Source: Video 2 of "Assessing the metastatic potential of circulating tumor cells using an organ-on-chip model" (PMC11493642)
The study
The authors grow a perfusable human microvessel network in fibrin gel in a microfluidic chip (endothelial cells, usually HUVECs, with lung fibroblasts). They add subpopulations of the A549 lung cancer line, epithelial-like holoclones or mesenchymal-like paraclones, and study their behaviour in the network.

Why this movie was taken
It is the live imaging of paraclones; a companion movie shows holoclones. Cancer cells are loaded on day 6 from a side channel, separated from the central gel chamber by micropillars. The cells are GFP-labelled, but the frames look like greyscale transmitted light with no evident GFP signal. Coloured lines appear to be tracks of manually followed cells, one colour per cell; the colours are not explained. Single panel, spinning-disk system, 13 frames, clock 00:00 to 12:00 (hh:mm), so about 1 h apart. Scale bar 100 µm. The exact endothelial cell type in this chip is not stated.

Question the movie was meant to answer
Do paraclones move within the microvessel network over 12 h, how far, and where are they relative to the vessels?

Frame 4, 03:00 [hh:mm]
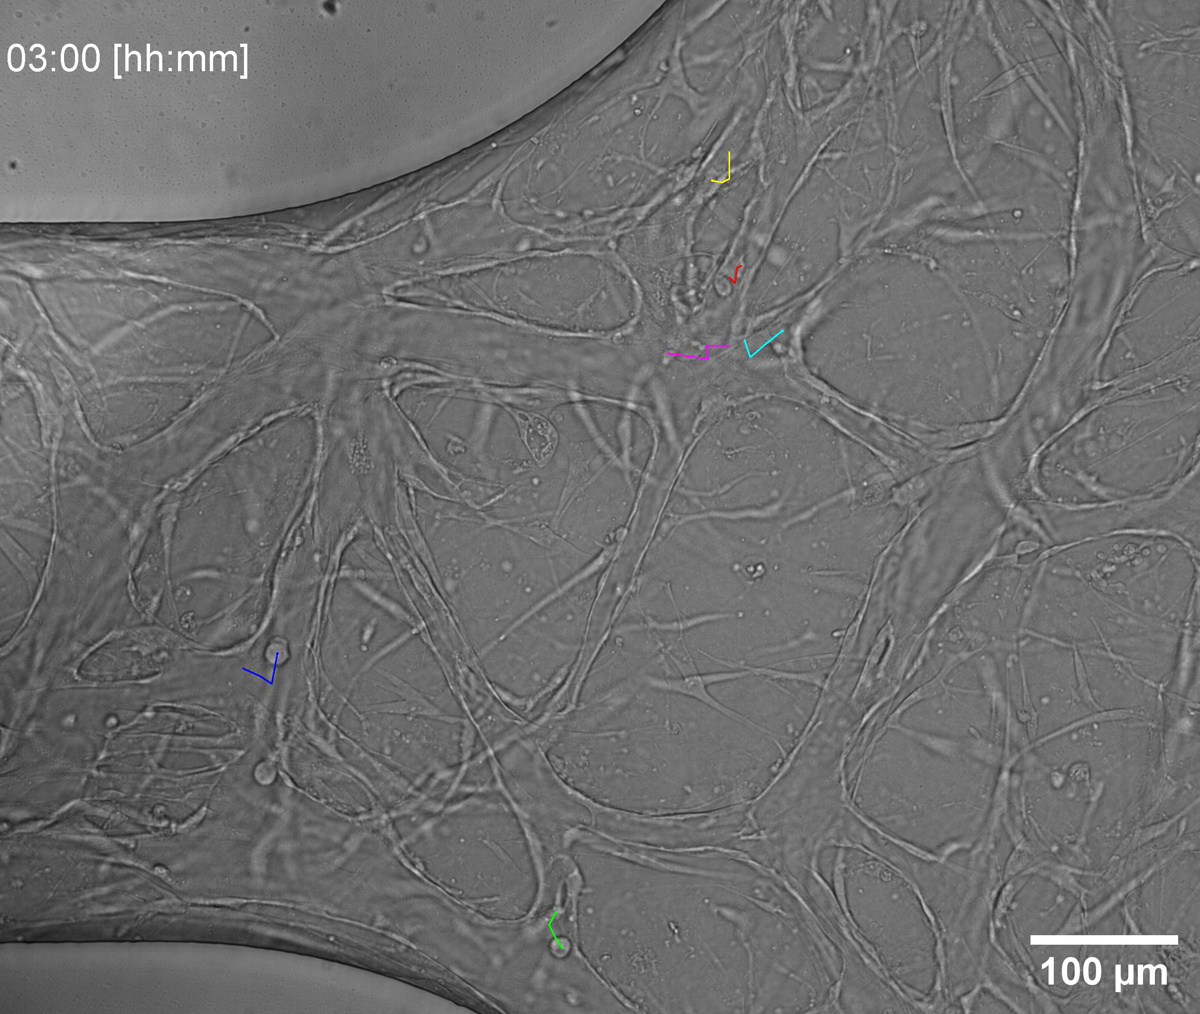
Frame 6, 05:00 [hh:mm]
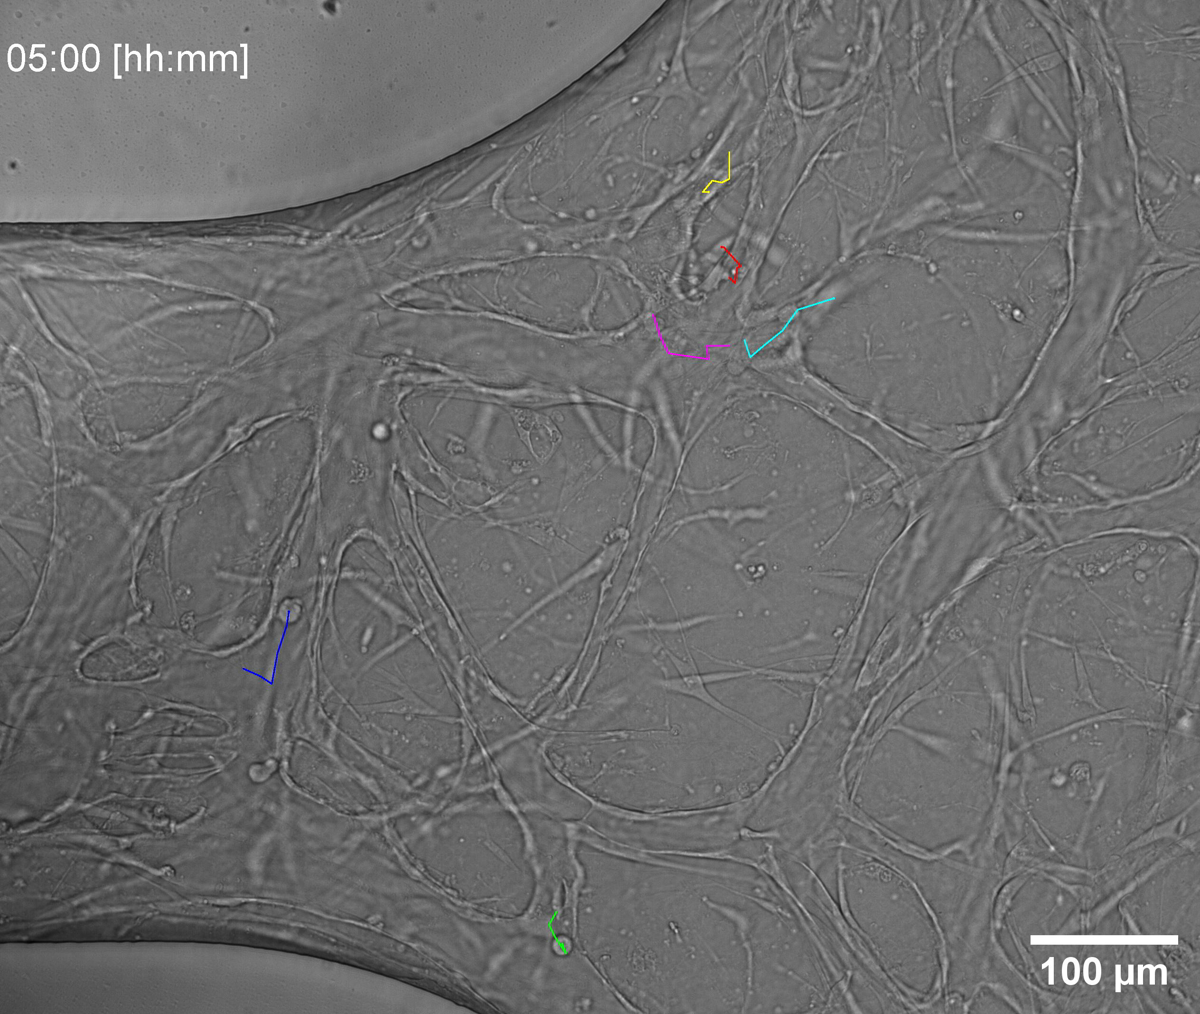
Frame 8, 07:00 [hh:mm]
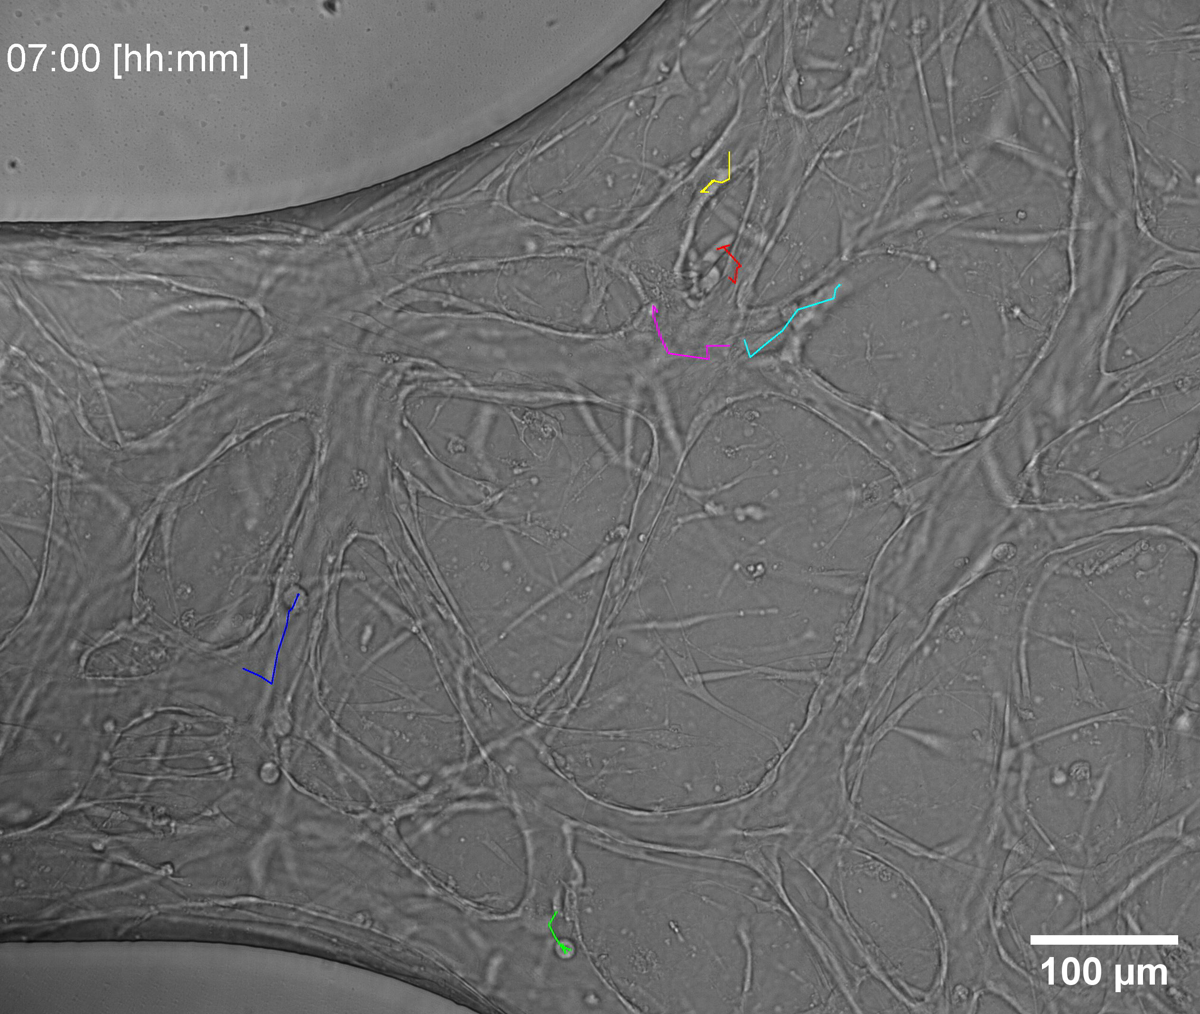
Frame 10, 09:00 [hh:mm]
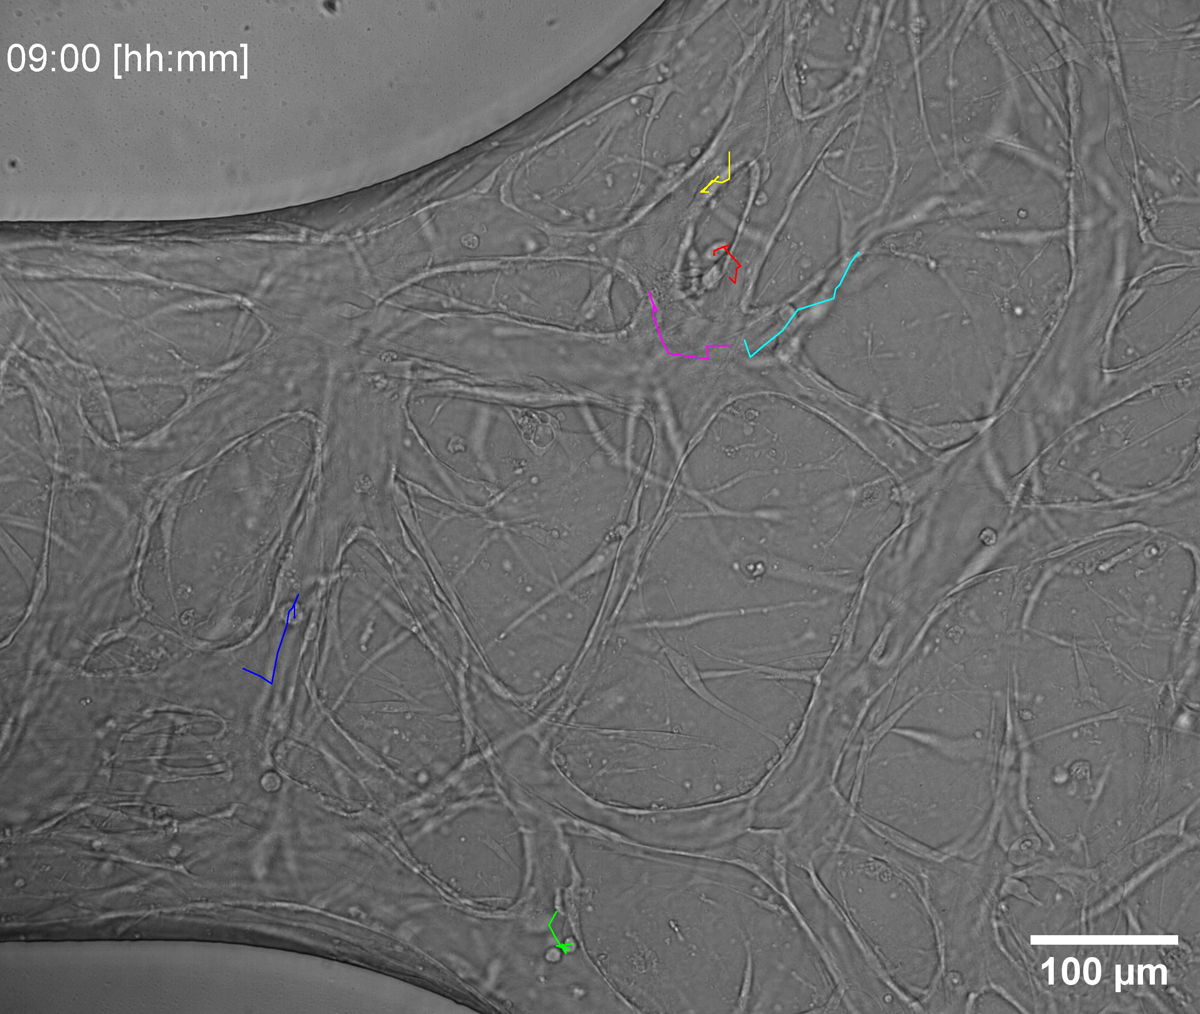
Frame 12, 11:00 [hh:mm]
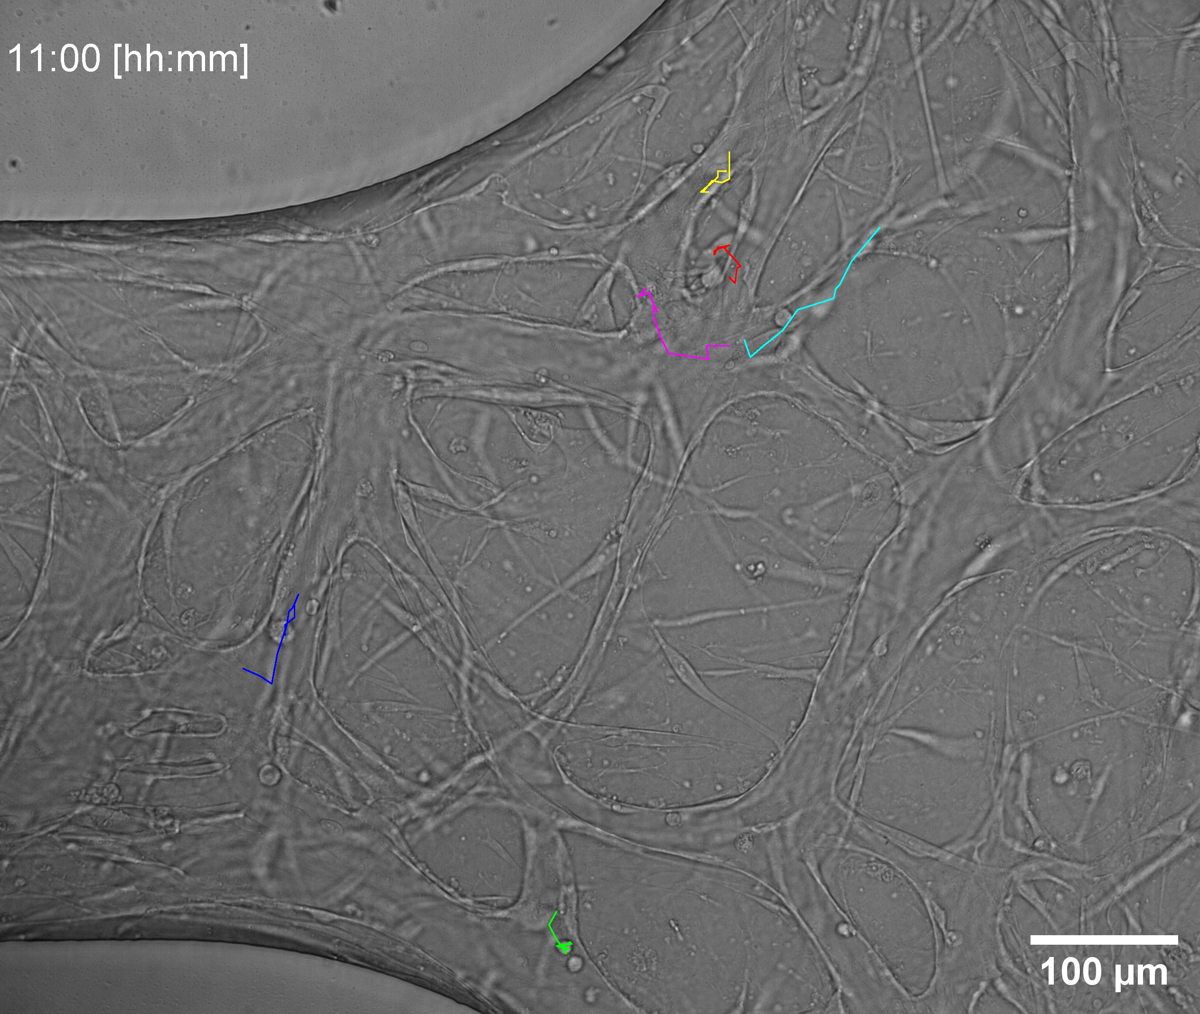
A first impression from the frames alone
A cell that stayed round for hours becomes two smaller round bodies, and both later disappear. Seen: the lodged cell looks round and constant in size to 08:00; at 09:00 two smaller touching round bodies lie there, they shift around each other by 11:00, and neither is visible at 12:00. Established: animal cells normally round up for mitosis for about an hour, much less than the rounding here. Inference: either a paraclone divided without ever spreading, or it was delayed in mitosis and then divided or slipped, or the two bodies are fragments of a dying cell. Division of a lodged, unspread cell that releases loose daughters would be a possible way to reseed cells downstream, but the movie does not show where they went.

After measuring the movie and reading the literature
A round, unspread cancer cell splits in two
In one filmed case, a lung cancer cell that stayed round for eight hours in a vessel-chip was replaced within an hour by two smaller round bodies of similar total volume, probably an ordinary cell division that was not directly seen, and both bodies were gone from the image in the last frame.

What cannot be tested comes first: this is hourly transmitted light with no nuclear, death or GFP signal, so neither division nor death is directly visible. The case is one of six tracked cells.

The split is real in the pixels. One smooth round body lies under the green track in frames 1 to 9, two in frames 10 to 12, none in frame 13.

The first reader's description needs two corrections. The cell was not constant in size: its ring diameter falls from 17.7 um to about 15 um by two hours and 13.9 um just before the split. Nor is it shown to be lodged: it moves about 19 um between one and four hours.

The most economical reading is division, about 70 per cent. The two bodies measure 11.6 um each and together hold 75 to 114 per cent of the parent's volume from two hours on, depending on edge and reference frame; a separate template fit gives 93 per cent with slightly unequal bodies. Published daughters together equal the mother's prophase volume. A newcomer beside an unchanged parent would leave a 14 um body, and none remains. Against this, the pair holds only about half of the parent's frame-1 volume, and early shrinkage could mean a dying cell, though another round cell's ring shrank and grew again without splitting.

Mitotic delay is not supported. Nearly every cancer cell is round at the start because it was just loaded from suspension. Long roundness is failure to spread. A Ras-mutant line dividing unattached would not be surprising: work opened here reports cytokinesis without adhesion and cites Ras as permitting it.

The disappearance is real in this image plane. Local contrast falls from 25.8 to 6.6 at the lower body and from 17.1 to 4.0 at a nearby debris particle, while gel features and another round cell hold. Joint loss suggests displacement of loose objects, but that is inference; the chip is described as static, and reseeding is untested. The authors' track adds a point where no cell is seen, so one body may have moved in depth.

The event did not clearly recur among six tracked cells in the holoclone movie, though ambiguous small bodies lie near one of them. The paper uses the film for migration and, in the passages and figures seen, reports no division. Nearest opened work reports intravascular proliferation in mouse lung. What is left is one probable, ordinary division in a new setting, plus a caution that one manual track passes from a single body to one of two.

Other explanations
1. Apoptotic or blebbing fragmentation, about 13%. For: the parent shrank early and never spread; cell B budded a lobe at f6 and was single again at f7. Against: two smooth near-equal spheres holding most of the volume. Cell B's ring also fell (17.7 to 14.3 um) and rose again to 15.6 um, so a fall in ring size alone does not mean death.
2. The parent left and other bodies arrived, or overlapping cells came apart, about 14%. For: a companion at f1-f2; free bodies appear in lumens late in both movies; hourly gaps. Against: an unchanged parent would still measure about 14 um and neither body does; the companion was 14.6 um; two similar arrivals at one spot in one hour is a coincidence.
3. Prolonged mitotic arrest before division, about 3%: untestable without chromatin; slippage alone gives one cell, not two.
Disappearance rivals: z move, spreading or transmigration of at least one body, about 25% (the authors' track continues in f13); death of both within the hour, about 15%.

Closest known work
Nearest opened: PMC11136671 (in part): tumour cells arrested in mouse lung either proliferate intravascularly or extravasate. Same: division of tumour cells inside vessels. Differs: in vivo, over days, no single filmed cell in the passages read. Left as new: only one probable, filmed division of an A549 paraclone in a vessel-chip.
PMC12872491 (in part): breast cancer cells residing and reported to proliferate in lung vessels; cites Al-Mehdi et al. 2000 (not opened).
PMC12191188 (in part): MSCs complete cytokinesis unattached; cites HRAS-mutant BJ fibroblasts doing so. Differs: cell type, no vessel. A549 carries mutant KRAS (established knowledge).
PMC3741384 (in part): cells stalling late in cytokinesis in suspension; cites active Ras overriding the block. Differs: lobed cells.
PMC2198941 (in part): two daughters together equal the mother's prophase volume; the relation used here.
PMC7411039 (in part): zebrafish intravascular tumour-cell tracking; no division passage found.

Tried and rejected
Bad or defocused last frame: fixed gel features and cell B keep contrast. Drift: one shift between f1 and f2, under about 2.5 px afterwards. First size fits at f7-f12 locked on the track overlay; redone with masking, where two fits still failed. A ring-template detector over both movies also hits gel specks, so it gives no division rate. Stability correlations truncated in a check, rerun in a check. Ten searches found no filmed tumour-cell division in a vessel-chip, but they match titles and abstracts only and cannot show absence.

